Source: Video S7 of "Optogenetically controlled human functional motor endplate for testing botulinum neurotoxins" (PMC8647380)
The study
The authors coculture motor neurons derived from human induced pluripotent stem cells with immortalized human skeletal muscle cells (AB1167c4), as a dish model of the motor endplate. Neurons are transduced with ReaChR, a light-gated channel (hSyn1 promoter); muscle cells with the calcium sensor GCaMP6f (CMV promoter).

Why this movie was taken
It is a drug test of the light-controlled coculture. Tubocurarine (150 µM), an acetylcholine receptor antagonist, was added, and myotubes were recorded before and after stimulation at 590 nm (20 pulses of 20 ms, 20 mW/cm²). Single grayscale panel, spinning disk microscope, 37 °C; the signal is GCaMP6f fluorescence, brighter when calcium rises. The related plots cover 0–180 s in 60 s windows, but the frame interval, exact times of drug addition and light in this file, and scale are not given. No labels or clock are visible in the first and last frames.

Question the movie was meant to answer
With tubocurarine added, how does myotube calcium signal behave over time, before and after light stimulation of the neurons?

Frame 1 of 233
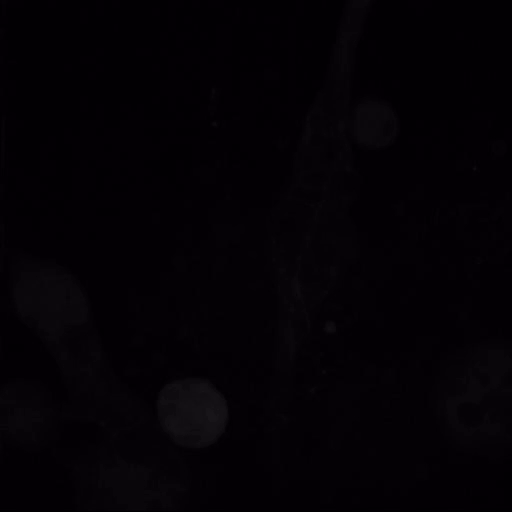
The muscle cells in this human motor endplate model appear to be at rest: GCaMP6f, which they carry, is barely above background, as expected when cytosolic calcium is low. A long, thin myotube and a second, club-ended fibre show only faintly. The rounded cells beside them are somewhat brighter, probably because they are thick, poorly spread or unfused muscle cells that express more reporter or hold higher basal calcium; one frame cannot separate these. The motor neurons carry ReaChR rather than GCaMP6f, so their axons and terminals are not reported here.

In a working junction, 590 nm light opens ReaChR and depolarizes the neuron, whose terminals release acetylcholine. Nicotinic receptors on the myotube then open, the membrane depolarizes, and voltage sensing by Cav1.1 opens ryanodine receptors, so the sarcoplasmic reticulum releases calcium and GCaMP6f brightens. Tubocurarine competes with acetylcholine at the receptor, so it should break this chain after transmitter release while leaving the muscle's own calcium machinery intact. A myotube that stays dim after light would fit that block; a flash could mean incomplete block or spontaneous, nerve-independent release. The frame does not show whether the drug is already present, so this dimness alone is not evidence of block.

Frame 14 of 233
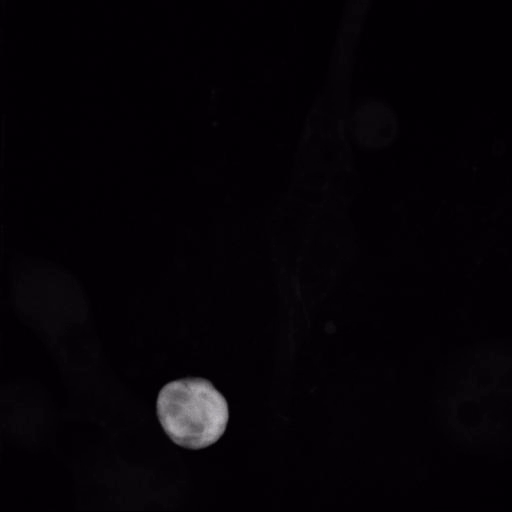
The muscle is firing calcium transients, mostly cell by cell, although one pair coincides. The rounded cell near the club-ended fibre flashes at frames 2 and 5, clears to near rest by 10, rises slightly at 11, and is brightest so far now. The long myotube brightens along its visible length at 11 and 12 and is dark again by 13, so its onset falls in the same frame as the rounded cell's small rise. The other cells stay quiet.

GCaMP6f rising across a whole cell and then clearing fits sarcoplasmic reticulum release followed by SERCA reuptake. The trigger is open. The mostly separate timing could mean self-firing muscle or different nerve inputs; in other cocultures of human myotubes with motor neurons, nicotinic antagonists inhibit contractions (PMC7909653), so acetylcholine drive is a serious candidate.

The myotube's middle shifts slightly along its axis with the rise and returns as calcium clears, while the club-ended fibre stays still, which suits a small twitch. The rounded cell, which I had treated as possibly just poorly spread, is clearly calcium-active; its dim patches may be nuclei or vacuoles.

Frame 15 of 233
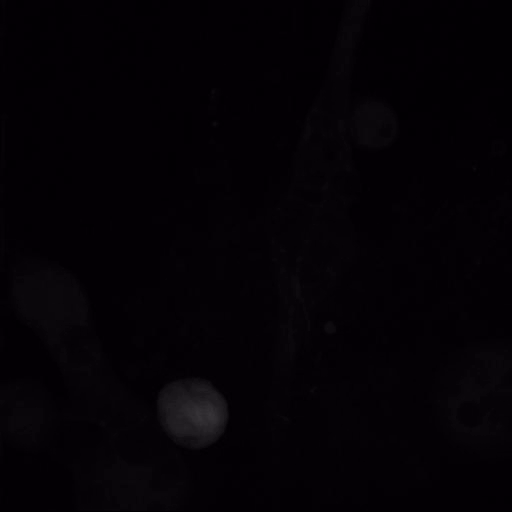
The rounded muscle cell is clearing its calcium: GCaMP6f falls from near its peak to a faint glow within one frame, while the long myotube and the club-ended fibre stay close to rest. This repeated decay, after each flash so far, is the useful evidence, because a dying or leaky cell would be expected to stay bright. The cell can evidently still lower its calcium, probably by SERCA pumping it back into the sarcoplasmic reticulum, with some extrusion across the membrane. With the frame interval unknown, the decay cannot be given a rate.

The drop is not quite complete or even, as one side stays slightly brighter, perhaps from slower clearance or greater thickness there. The dim patches also lose contrast. If they are nuclei, their calcium may lag behind the cytosol, but low signal could also hide them. The cell's outline barely changes, so these two frames show calcium handling without obvious contraction.

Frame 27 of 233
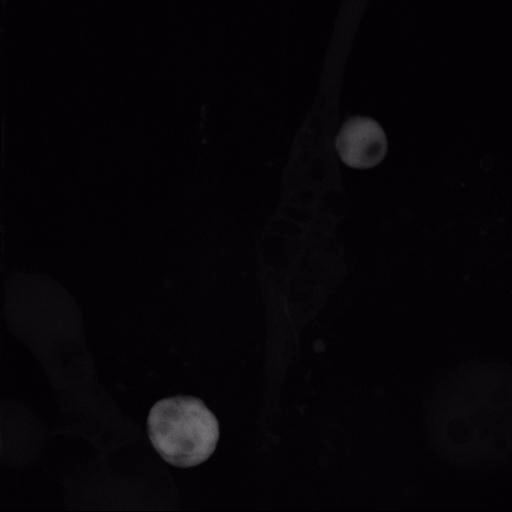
The rounded muscle cell near the club-ended fibre keeps firing, and a second rounded cell beside the long myotube now joins it. The first clears its calcium to near rest by frame 19, flashes at 21, falls by 23, then fires two close transients, at 25 and, after a partial fall at 26, a stronger one at 27. Such repeated release and clearance shows that its stores refill, whether the pacing comes from the muscle or from nerve input.

The second cell stays dim through frame 26 and lights at 27. One overlap could be chance, and shared acetylcholine drive remains possible. The adjacent long myotube stays near rest, so the rise has not visibly spread into it. The second cell's single dark spot, probably a nucleus or vacuole, was already faintly visible at rest.

The first cell's dark patches show at peaks and fade during decay, which favours compartments where calcium lags or the reporter is sparse. All cells shift together, so this is drift rather than contraction.

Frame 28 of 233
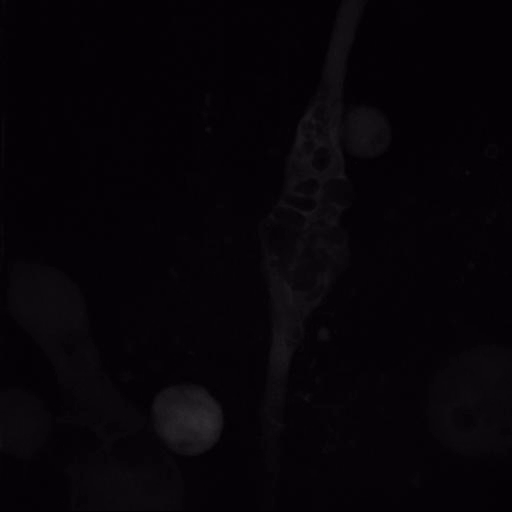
The long myotube is now releasing calcium while both rounded cells clear theirs, so the cells swap states rather than rise together. GCaMP6f brightens modestly along both thin arms and the swollen middle of the myotube, as it did more strongly at frames 11 and 12, which fits a propagated muscle action potential releasing calcium along the fibre. The rounded cell beside it drops almost to rest and the other falls to a partial glow. This staggered timing weakens the case for the overlap at frame 27 being one shared acetylcholine command, but separate nerve inputs could stagger cells just as independent muscle firing would, and neither drug nor light timing is marked.

The brighter cytoplasm outlines many unequal dark cavities separated by thin strands. These are probably vacuoles, perhaps with some nuclei among them, which suggests a stressed myotube that can still fire. The whole field jumps together here, so a focus change or recording gap may sharpen this detail, and contraction cannot be inferred.

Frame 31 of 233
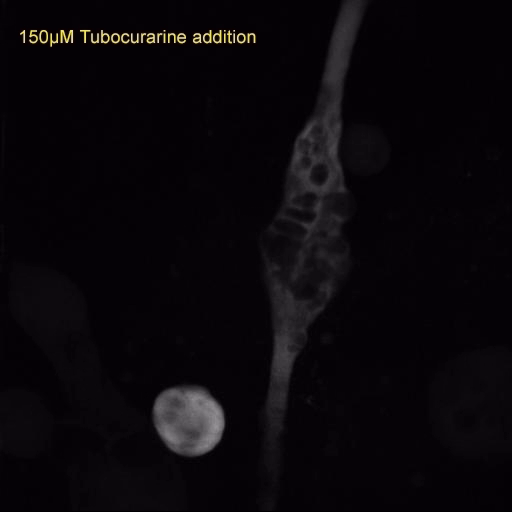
The muscle keeps releasing calcium as tubocurarine goes in, so the drug has not silenced it within these first frames. The addition is now marked from frame 29, so the earlier transients were probably a drug-free baseline and say nothing about resistance to block. The long myotube clears to near rest at 29, releases calcium again along both arms and its swollen middle at 30, and is brighter still at 31. As its calcium rises, its middle slides toward the lower arm and carries the attached cell with it, while the club-ended fibre hardly moves; this local motion suits contraction, though flow from the addition could also drag it. The rounded cell near the club-ended fibre goes on clearing through 30, then flashes strongly at 31. The attached cell only fades.

The two rises overlap, but the myotube leads by a frame, so one simultaneous trigger is not needed. Such release could bypass nicotinic receptors, through the muscle's own action potentials. It could also be acetylcholine-driven, if the drug has not yet reached or occupied enough receptors; pipetting might also have stimulated the cells. Persistence well after addition would favour receptor-independent firing, while progressive quieting would suggest cholinergic drive.

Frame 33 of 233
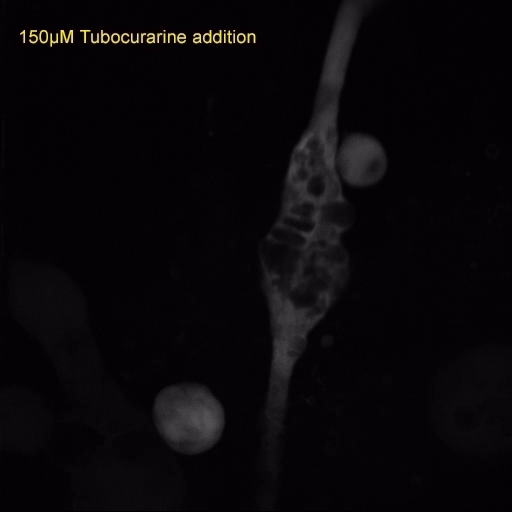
The muscle is still releasing calcium under tubocurarine, and the long myotube is probably contracting. GCaMP6f stays raised in it throughout, whereas its first transient, at frame 11, was gone two frames later. The rounded cell near the club-ended fibre falls sharply at frame 32 but then holds a partial glow at 33 instead of clearing. Closely spaced releases or slower calcium removal could explain both; pipetting stress is also possible. The rounded cell touching the myotube stays dim until 33, then flashes, so the cells still keep different timing.

At 33 the myotube's swollen middle goes on with the slide toward the lower arm that began at 30, carrying the touching cell with it, while the other rounded cell barely moves. That local displacement is not whole-field drift. It probably reflects excitation–contraction coupling, with shortening farther along the fibre pulling the middle; fluid flow moving a loosely attached fibre remains possible. Neither the persistent calcium nor the movement yet shows that receptors are blocked and bypassed, because the drug may not have equilibrated.

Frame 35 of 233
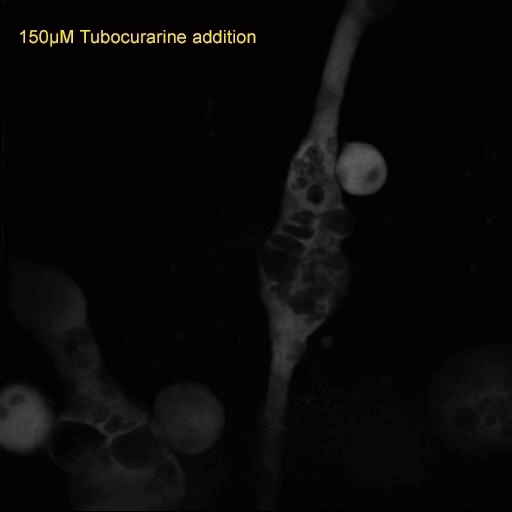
The muscle response is now spreading: cells that were quiet before tubocurarine are releasing calcium, so the addition seems to be followed by recruitment rather than silencing. The rounded cell on the far side of the club-ended fibre flashes at frame 34 and is brighter at 35, when the club-ended fibre and a cell across the field rise too. The rounded cell between them and the long myotube holds its glow through 34, then clears, while the myotube stays raised and its attached cell brightens.

Such staggered recruitment suggests a shared disturbance acting on cells with different delays. Pipetting stress or ATP released by disturbed cells could do this. Curare can also weakly activate fetal-type receptors in other work, and immature myotubes may carry them. No light is marked.

The myotube's middle slides further at 34, then partly returns, which suits a twitch beginning to relax, though flow remains possible. Large cavities now show in the club-ended fibre's base, so probable vacuolation is not unique to the long myotube.

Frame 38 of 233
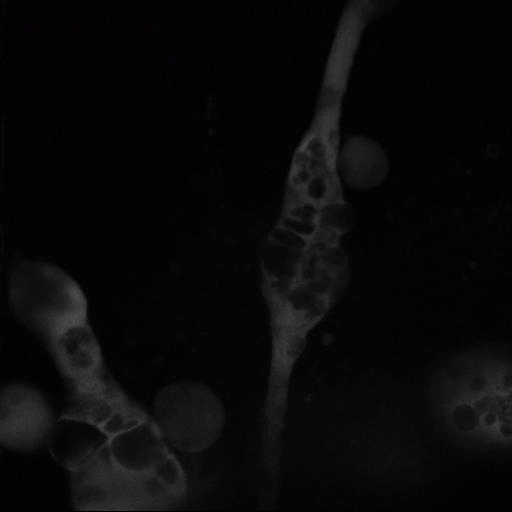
The calcium response under tubocurarine is dividing: rounded muscle cells are recovering while the larger, vacuolated cells load further. The rounded cell attached to the long myotube holds high GCaMP6f signal through frame 37, then falls almost to rest at 38. Its clearance machinery, probably SERCA, therefore still works, and the sustained phase likely reflected continued release or entry that then stopped. The far-side rounded cell also declines.

By contrast, the club-ended fibre climbs clearly at 37 and 38 along its visible length, most strongly at the neck of the club, and the cell across the field rises alongside it. The long myotube stays modestly raised. Their slower, longer elevation could mean repeated release, calcium entry or weaker clearance in stressed cytoplasm. The dip at 36 is mostly defocus.

The addition label is gone from frame 36, and no light is marked. A shared disturbance from the addition remains plausible, but spontaneous activity could also contribute. Tubocurarine has not silenced the muscle so far, which does not tell us whether its receptors are blocked.

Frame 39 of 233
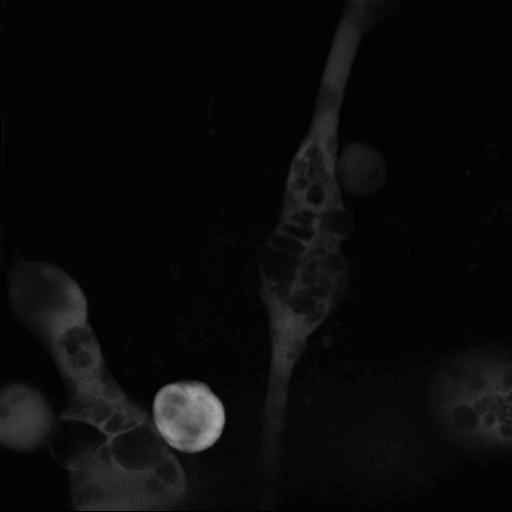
The rounded muscle cell near the club-ended fibre fires strongly again under tubocurarine. It goes from near rest to a strong GCaMP6f flash within one frame, as it did before the drug. It was still close to rest at frame 38, so its sarcoplasmic reticulum has evidently kept or refilled enough calcium for another large release. The steep, cell-wide rise fits an all-or-none event, probably an action potential opening ryanodine receptors. The dim patches reappear, as in earlier flashes.

The far-side rounded cell recovers part of its fading signal in the same frame, so the flash may not be wholly solitary, but no quiet cell is newly recruited. The club-ended fibre beside it holds level, and the long myotube and its attached cell ease slightly, so calcium release does not visibly spread to neighbours. The myotube's middle nevertheless jerks toward its lower arm without a new rise in its visible part, so a pull may come from contraction outside the field.

Self-firing and incomplete receptor block both remain possible, and no light is marked. The loading I described in the larger cells at frame 38 has not continued here.

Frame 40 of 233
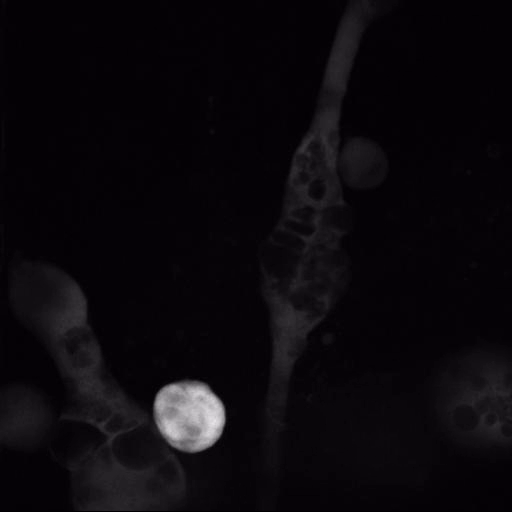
The rounded muscle cell near the club-ended fibre is still releasing calcium faster than it clears it, while the other raised cells begin to ease. Its GCaMP6f signal climbs further from frame 39, so what I read there was still the rising phase. The signal was stronger toward the rim at 39, and the interior has now filled in. This could mean release begins near the surface membrane and reaches the core later, as known from muscle cells with immature T-tubules, though thickness or focus could contribute. The dim patches brighten too but lag behind, and the outline barely changes, so contraction is not evident.

The far-side rounded cell loses more than half of its raised signal, and the club-ended fibre and the cell across the field dim in parallel by about a fifth. All three still sit several times above their resting level, so clearance has started but is far from complete. A fading disturbance from drug addition or progressive receptor block could both do this, and the strong firing beside them shows that tubocurarine has not stopped the muscle's calcium release.

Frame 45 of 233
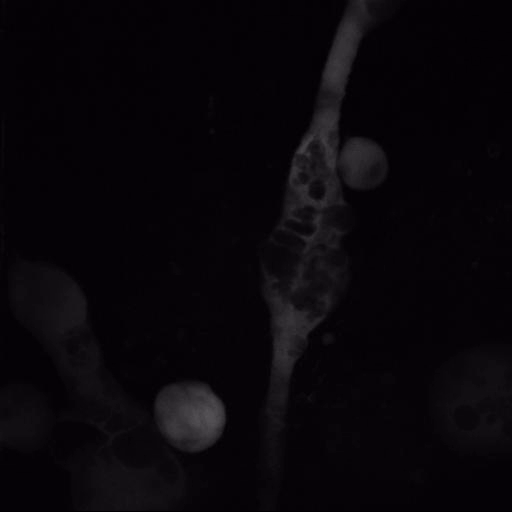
The rounded muscle cell near the club-ended fibre holds its calcium high through frame 44 before clearing much of it, a longer event than its earlier flashes. I read its onset as one all-or-none event, but this plateau better suits repeated firing or prolonged release and entry that keeps pace with SERCA uptake. Its dim patches lose contrast while the cell is still bright, so calcium is probably equilibrating into them; that favours nuclei over sealed vacuoles, though a small focus shift could add to it.

The other cells keep fluctuating. The far-side rounded cell releases calcium a second time, more weakly, at 42 to 44. The club-ended fibre and the cell across the field rise at 41, ease at 42 and rise at 43 in the same frames, which suggests coupling or a shared input.

At 45 all of these dim together. The long myotube and its attached cell do not, so lost illumination cannot explain it; a shared drive may have paused, or a recording gap may make separate recoveries look simultaneous. Tubocurarine has not quieted all the muscle, and no light is marked.

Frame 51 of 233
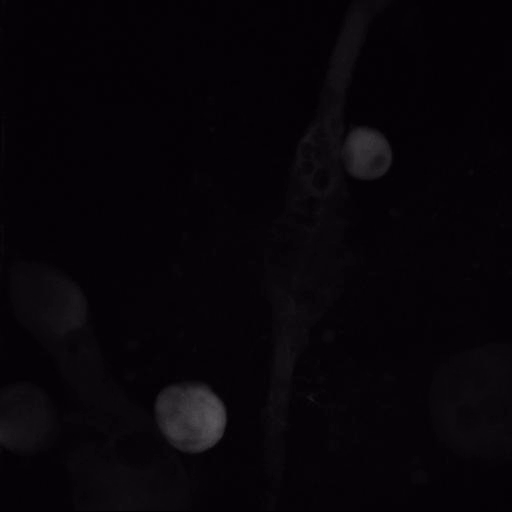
The muscle is still releasing calcium under tubocurarine, and the club-ended fibre and the cell across the field do so in lockstep. Both brighten at frame 46, dim at 47, rise again at 48 to 49 and are near rest by 50, just as they have shared every rise and fall since frame 35. A faint, out-of-focus body lying between them brightens and dims in the same frames. That favours one syncytium or a coupled chain continuing below the focal plane, although a common nerve input that has escaped block remains possible; no light is marked.

The long myotube keeps its own timing, staying raised through 48, easing at 49 and clearing almost to rest by 51. Its vacuolated middle and the attached cell slide back toward the upper arm while the other rounded cell hardly moves, which suits relaxation as calcium falls. The attached cell, which brightened gradually up to 48, stays raised while the myotube empties, so they are probably not tightly coupled. The rounded cell near the club-ended fibre holds a partial glow that begins to creep upward.

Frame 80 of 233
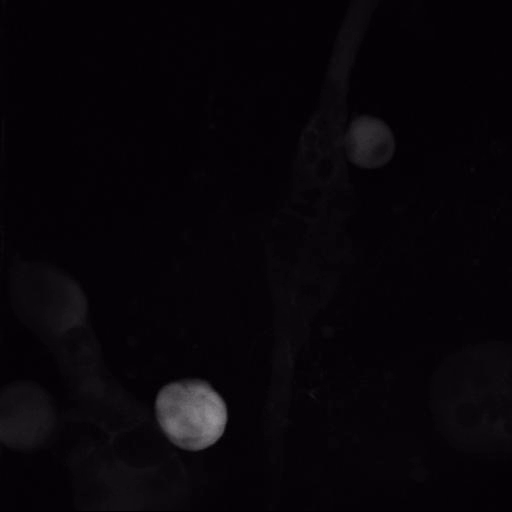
The transients have stopped under tubocurarine, but several rounded cells are left with raised calcium and one is still accumulating it. Frame by frame, the long myotube empties by about frame 54, and neither it, the club-ended fibre nor the cell across the field fires again. This quieting fits receptor block removing cholinergic drive, but a fading disturbance from the addition or run-down would look the same.

The rounded cell near the club-ended fibre behaves differently: GCaMP6f climbs smoothly from the start of this stretch and levels off at about 75 to 80, roughly six times its resting signal but below its strongest flash. A small field-wide step at frame 61 suggests a recording gap or refocus. Sustained calcium entry, perhaps store-operated, or weakening SERCA uptake and extrusion probably explains this better than action potentials. The far-side rounded cell also drifts upward and then holds, and the cell attached to the myotube stays well above rest while it slowly fades, so tonic elevation is shared by the rounded cells, possibly from stress.

No light is marked, so the quiet fibres offer a low baseline against which a nerve-evoked response would show.

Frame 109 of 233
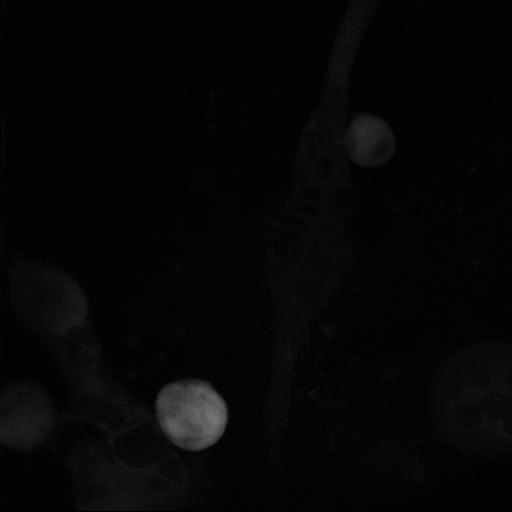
The fibres stay quiet under tubocurarine, and the rounded cell with the highest calcium has passed from slow accumulation into a slow, partial decline. No frame in this stretch shows a transient in the long myotube, the club-ended fibre or the cell across the field; the last two only creep up slightly, perhaps with focus.

The rounded cell near the club-ended fibre holds its GCaMP6f plateau until about frame 90, then loses about a fifth of its raised signal by 109. This is far slower than its earlier flashes, which emptied within a few frames. Entry and removal therefore probably remain almost balanced, with removal slightly ahead; photobleaching or a small focus shift could give a similar fade. The far-side rounded cell stays at two to three times its resting signal and the cell attached to the myotube fades from a similar raised level, so the tonic elevation is not confined to one cell. All keep their outline and reporter, so stress has not visibly ruptured their membranes.

The longer quiet is compatible with receptor block, but run-down would look the same. With no light marked, nerve-evoked transmission has not yet been visibly tested.

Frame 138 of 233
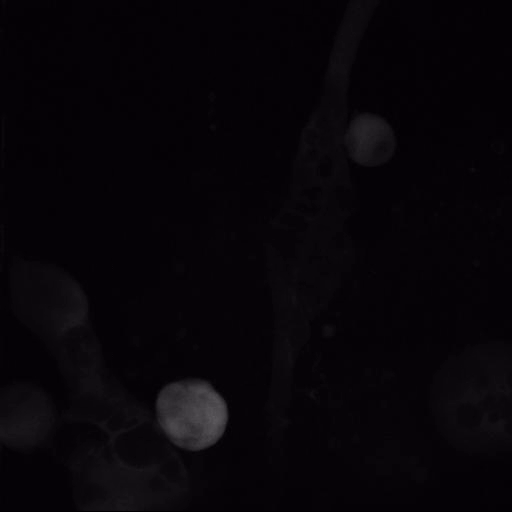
The light test has now been run, and the muscle does not visibly answer it. The 590 nm stimulation is marked from frame 121 to 136 and has ended by 138, yet no frame during or just after it shows a calcium rise or a twitch in the long myotube, the club-ended fibre or the cell across the field. In the study's drug-free light recording, by contrast, a myotube's transients become several-fold more frequent after the same kind of stimulation. If ReaChR fired the neurons and their terminals released acetylcholine, tubocurarine occupying the nicotinic receptors would explain the silence. A response shorter than the frame interval could still escape, and these particular fibres may lack innervation or may have lost excitability, since they were never lit without the drug here.

The rounded cell near the club-ended fibre continues its slow GCaMP6f decline without a step at the light, as do the two other raised rounded cells, so their calcium is probably independent of the nerve, though bleaching could contribute to the fade. In other work ReaChR responds best near 550 nm (PMC5090658), and its shorter-wavelength tail may reach GCaMP6f excitation, so imaging itself could have driven neurons earlier.

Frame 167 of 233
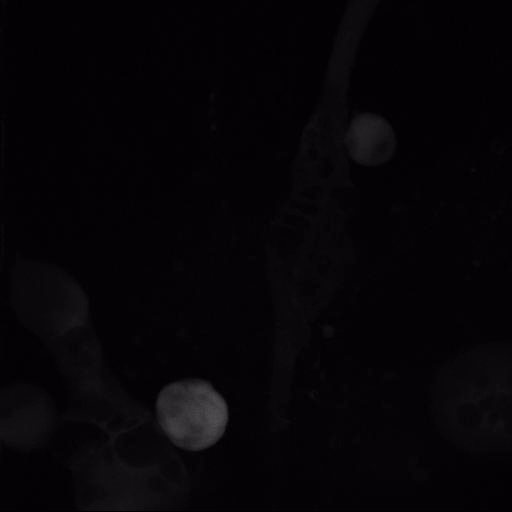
The muscle stays silent after the light, with neither a delayed calcium response nor a return of spontaneous firing. The long myotube, the club-ended fibre and the cell across the field stay low in every frame, and none shows a twitch-like displacement. This fits nicotinic receptors still occupied by tubocurarine. However, the fibres were already quiet well before the light, so lost muscle excitability would look the same. Washing out the drug, or depolarizing the muscle directly with potassium, would help separate the two.

The rounded cell near the club-ended fibre keeps most of its raised GCaMP6f signal and fades only slightly, without renewed flashes, and the other two raised rounded cells fade with it. Calcium entry and removal probably remain nearly balanced in these cells, with bleaching perhaps adding to the fade. Their intact outlines and retained reporter argue against gross membrane rupture, but this steady elevation no longer demonstrates that they can fire.

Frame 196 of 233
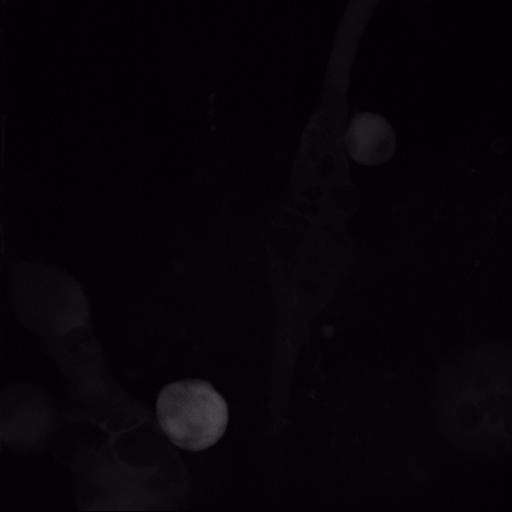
The muscle has settled into a steady quiet state under tubocurarine, with no visible calcium transient or twitch in any frame of this stretch. The long myotube, the club-ended fibre and the cell across the field hold low GCaMP6f signal and keep their vacuolated outlines. Holding cytosolic calcium low takes working pumps and a reasonably tight membrane, so their silence is unlikely to reflect calcium overload or gross membrane failure. It still does not show whether they could fire if their receptors were freed, so block and lost excitability remain unresolved.

The rounded cell near the club-ended fibre fades only slightly further, with its outline and dim patches in place. Its calcium balance is probably drifting slowly downward, though bleaching could produce the same fade. Its raised signal beside a persistently dim fibre gives no sign of calcium passing between them.

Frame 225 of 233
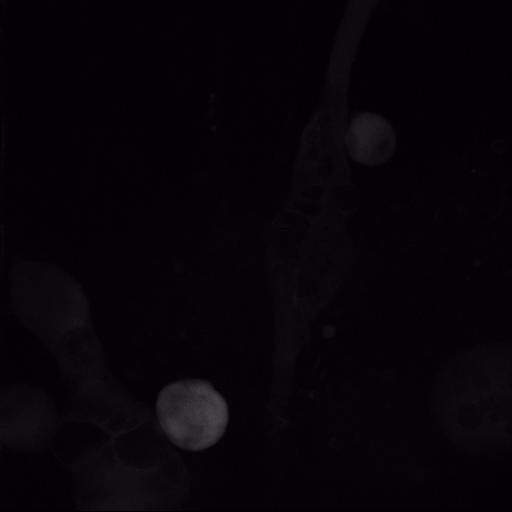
The muscle did not visibly change: no frame shows a calcium transient or a twitch. The long myotube, the club-ended fibre and the cell across the field stay low long after the 590 nm light, so the quiet state is stable and the block, if that is its cause, shows no sign of lifting. That is expected while tubocurarine, a competitive antagonist, stays in the bath.

The rounded cell near the club-ended fibre keeps its raised GCaMP6f signal with its outline and dim patches in place, so its calcium entry and removal probably remain close to balance.

Over the whole movie, mostly asynchronous firing before the drug gives way to a brief recruitment after addition, then to quiet that precedes the light and persists through it. This is compatible with receptor block, and the study's companion recordings also show tubocurarine stopping coculture calcium oscillations. Because firing stopped before stimulation here, this movie alone cannot exclude run-down or missing innervation.

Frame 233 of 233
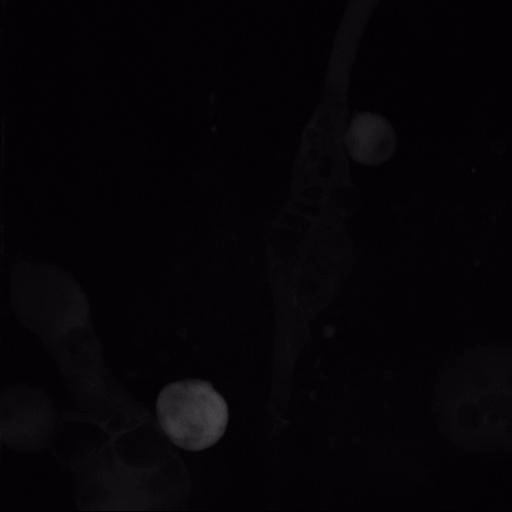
The muscle did not visibly change and ends the movie quiet under tubocurarine. The long myotube, the club-ended fibre and the cell across the field neither raise GCaMP6f signal nor twitch in any frame of this stretch, as in every frame since the light, so transients as long as the earlier ones were not missed; only events shorter than the frame interval could have escaped.

The rounded cell near the club-ended fibre stays at nearly three times its resting signal without a new flash, and its dim patches and outline persist. The cell attached to the myotube is also still raised, whereas the far-side cell has come back close to rest. Calcium handling in the first two has probably settled at a higher set point, with entry roughly matching removal, and this level is independent of the light as far as the frames show.

The quiet remains what receptor block predicts. Recovery of firing or of a light response after washout would be the test that separates block from run-down or missing innervation.

